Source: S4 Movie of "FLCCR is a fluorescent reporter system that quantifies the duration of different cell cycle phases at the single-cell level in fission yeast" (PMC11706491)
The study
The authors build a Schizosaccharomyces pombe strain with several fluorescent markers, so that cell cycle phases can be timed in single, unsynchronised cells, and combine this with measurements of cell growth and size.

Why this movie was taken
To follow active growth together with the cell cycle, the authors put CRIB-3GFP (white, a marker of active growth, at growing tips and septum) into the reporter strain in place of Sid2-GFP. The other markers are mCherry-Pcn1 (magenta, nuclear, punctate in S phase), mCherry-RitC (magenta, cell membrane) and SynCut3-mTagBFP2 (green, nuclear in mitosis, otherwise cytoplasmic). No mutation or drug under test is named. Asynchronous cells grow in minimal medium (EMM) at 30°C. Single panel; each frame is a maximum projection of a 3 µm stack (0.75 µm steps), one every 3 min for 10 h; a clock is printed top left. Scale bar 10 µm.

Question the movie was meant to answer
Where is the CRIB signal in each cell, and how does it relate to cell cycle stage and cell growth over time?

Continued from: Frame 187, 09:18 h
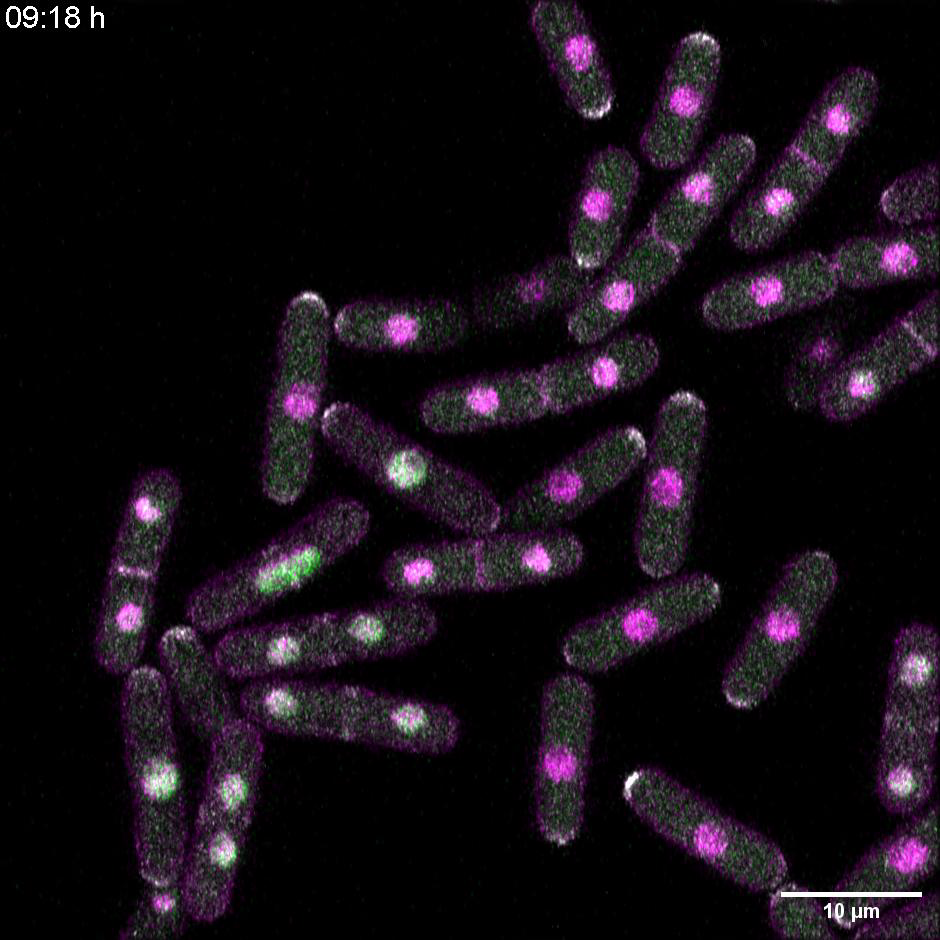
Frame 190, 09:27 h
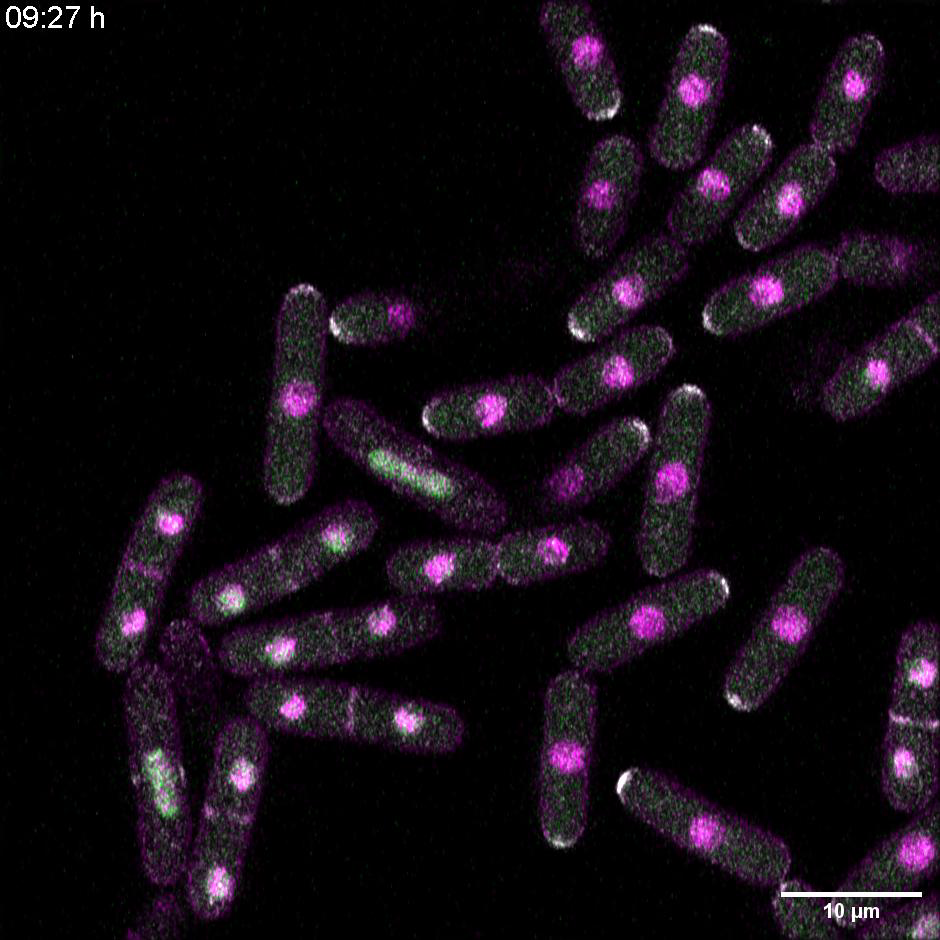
The lower cells finish spindle elongation and let their separated nuclei settle back, while the upper daughters repolarise. In the cell whose nucleus was stretching at 09:18, the nuclei moved from about 6.5 to 9.5 µm apart between 09:21 and 09:24, then eased back to about 8.5. Three neighbours also drew their nuclei back by roughly 1 µm or slightly more, probably because the spindle had disassembled. SynCut3 is leaving these nuclei. The most advanced of the four had a CRIB line by 09:24 and a second now shows one forming; the other two have only faint mid-cell signal or edge patches.

The two cells that had just imported SynCut3 lost their tip caps and are now in anaphase. The lower-left one already shows small CRIB spots beside its stretched nucleus, as the first dividing cells did, so Cdc42 activation at mid-cell can begin before the nuclei separate.

Three upper pairs have split or nearly split, and CRIB has strengthened at their outer, old ends within minutes. The pair just below them has only now pinched apart and lacks clear caps, so repolarisation timing relative to separation varies.

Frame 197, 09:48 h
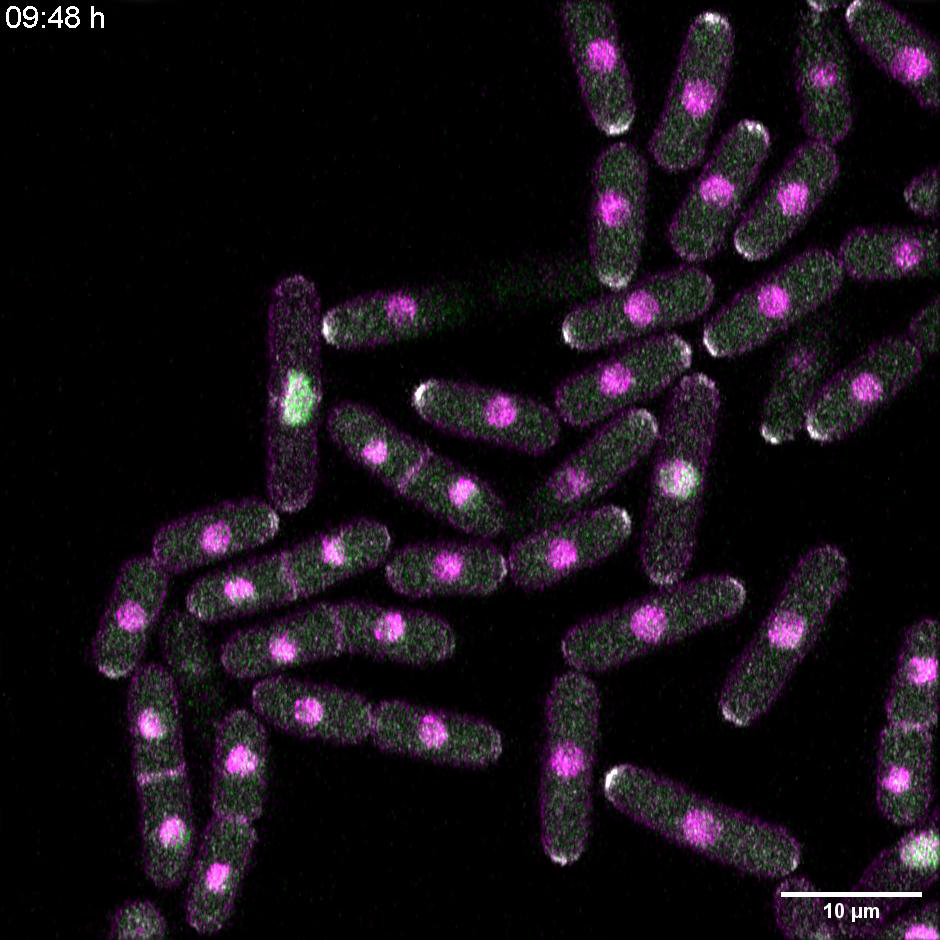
The lower cells carry out septation on a shared schedule, while two long interphase cells give up tip growth for mitosis. The two lower cells with only faint mid-cell signal at 09:27 had CRIB lines by 09:30–09:33, and the two then in anaphase had lines by about 09:42, roughly 12 min after their nuclei separated. The earliest line, from 09:24, dimmed and its daughters have now pinched apart, probably as septum wall is digested; faint CRIB is returning at an outer end.

The long cell on the left grew by about 1 µm to nearly 17 µm. Its nucleus paled around 09:36 with caps still present, filled with SynCut3 by 09:42, and now begins stretching between bare tips. A central cell imports SynCut3 at about 15 µm with weak tip CRIB, so length at entry again varies.

The left-edge daughters separated by about 09:42, with CRIB at their outer, old ends. One middle daughter instead shows weak CRIB at its new end, perhaps early activation there or residual division-site signal.

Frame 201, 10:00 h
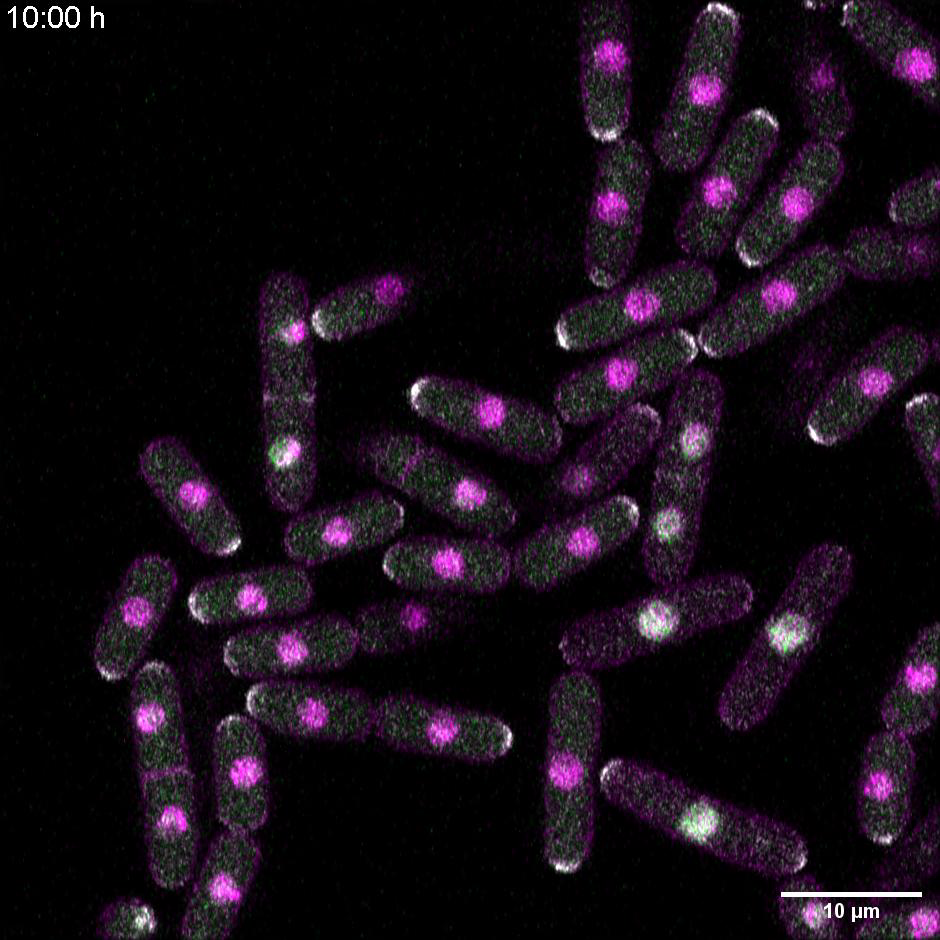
The last frames catch the whole cycle of Cdc42 activity, from tips to septum and back, spread across different lower cells. Three long cells (about 14–16 µm) imported SynCut3 between about 09:51 and 09:57. One now has nearly bare tips, while the other two retain weakened CRIB, so clearing again trails import.

The central cell stretched its nucleus at 09:57 and now has two, 6 µm apart. In the left-hand long cell, the nuclei moved from about 4 to 8.5 µm apart between 09:51 and 09:54, and a CRIB line is now forming.

Two septated pairs pinched by 09:51, and CRIB strengthened at the outer, old ends of their in-focus daughters by 09:57–10:00. The middle daughter's new-end CRIB faded by 09:54 as its old end gained a cap, favouring residual division-site signal over the early new-end activation I raised.

Across this movie, active Cdc42 marks elongating ends in interphase and moves to mid-cell for septation, consistent with one reused polarity system.

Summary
Fission yeast cells use active Cdc42, reported by CRIB-3GFP, first to direct tip growth and then to mark the division site. Three cells at 00:00 became a field of about 40 by 10:00, including some that entered from its edges, with successive mitoses in tracked lineages about 2.5–3.6 h apart. Interphase cells elongated mainly at CRIB-rich old ends; some later gained a weaker new-end cap, consistent with NETO. At mitotic entry, SynCut3 filled the nucleus and tip CRIB faded over several minutes. The nucleus stretched about 11 min after import (usually 9–12 min in 41 tracked cells), far less variable than the time of entry. CRIB spots appeared at the mid-cell cortex as early as this stretching, and a septum line formed about 9–12 min later, while nuclear SynCut3 was still falling. CRIB left the older septa and returned to outer, old ends around the time daughters separated. Changing mitotic and septation kinase activity probably times these switches; SynCut3 import itself needs CDK phosphorylation (PMC8248981), but no septation kinase was measured.

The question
The movie answers this partly. It clearly shows where CRIB is in interphase and mitosis: tip caps in interphase, bare tips in anaphase (05:54), mid-cell edges and lines during septation (08:57), then old-end caps again (08:00, 10:00). Growth fits this pattern: in the clearest lower cell before 05:54, the CRIB-rich end advanced while the new end stayed nearly put. This is correlation, since Cdc42 was not perturbed. S phase is not resolved: Pcn1 never formed clear foci, and its compact forms could not be told from nuclear reshaping, SynCut3 exit or focus. NETO timing is uncertain because tilt and refocusing alter weak caps, and membrane RitC contributes to septum lines.

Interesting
1. Cells begin SynCut3 import while tip CRIB persists (05:54, 08:39, 10:00). Polarity loss may need more mitotic kinase activity than import does, as CDK substrates differ in sensitivity (PMC5161751), or may simply take longer. I am fairly sure of the order, though tilt can dim a cap briefly (07:00). Faster imaging with graded Cdc2 inhibition would test it.

2. CRIB reaches mid-cell as the nucleus first stretches, before SynCut3 leaves (00:15, 07:24, 08:21, 09:27). Septum polarity may start before mitotic exit is complete, which agrees with septum ingression reported in early anaphase (PMC5993333). I am fairly sure of the order in well-focused cells, given 3-min sampling. Imaging CRIB with Sid2 and a ring marker, with and without SIN activity, would test what triggers it.

3. Cells enter mitosis at about 13.5–17 µm, and one sister pair about 45 min apart, the shorter one waiting. Size control may act through surface area (PMC3956294) as well as length, with added noise. I am sure length varies, but tilt affects it and the cause is unknown. Three-dimensional size measurements at import in many sister pairs, including *cdr2* mutants, would test it.

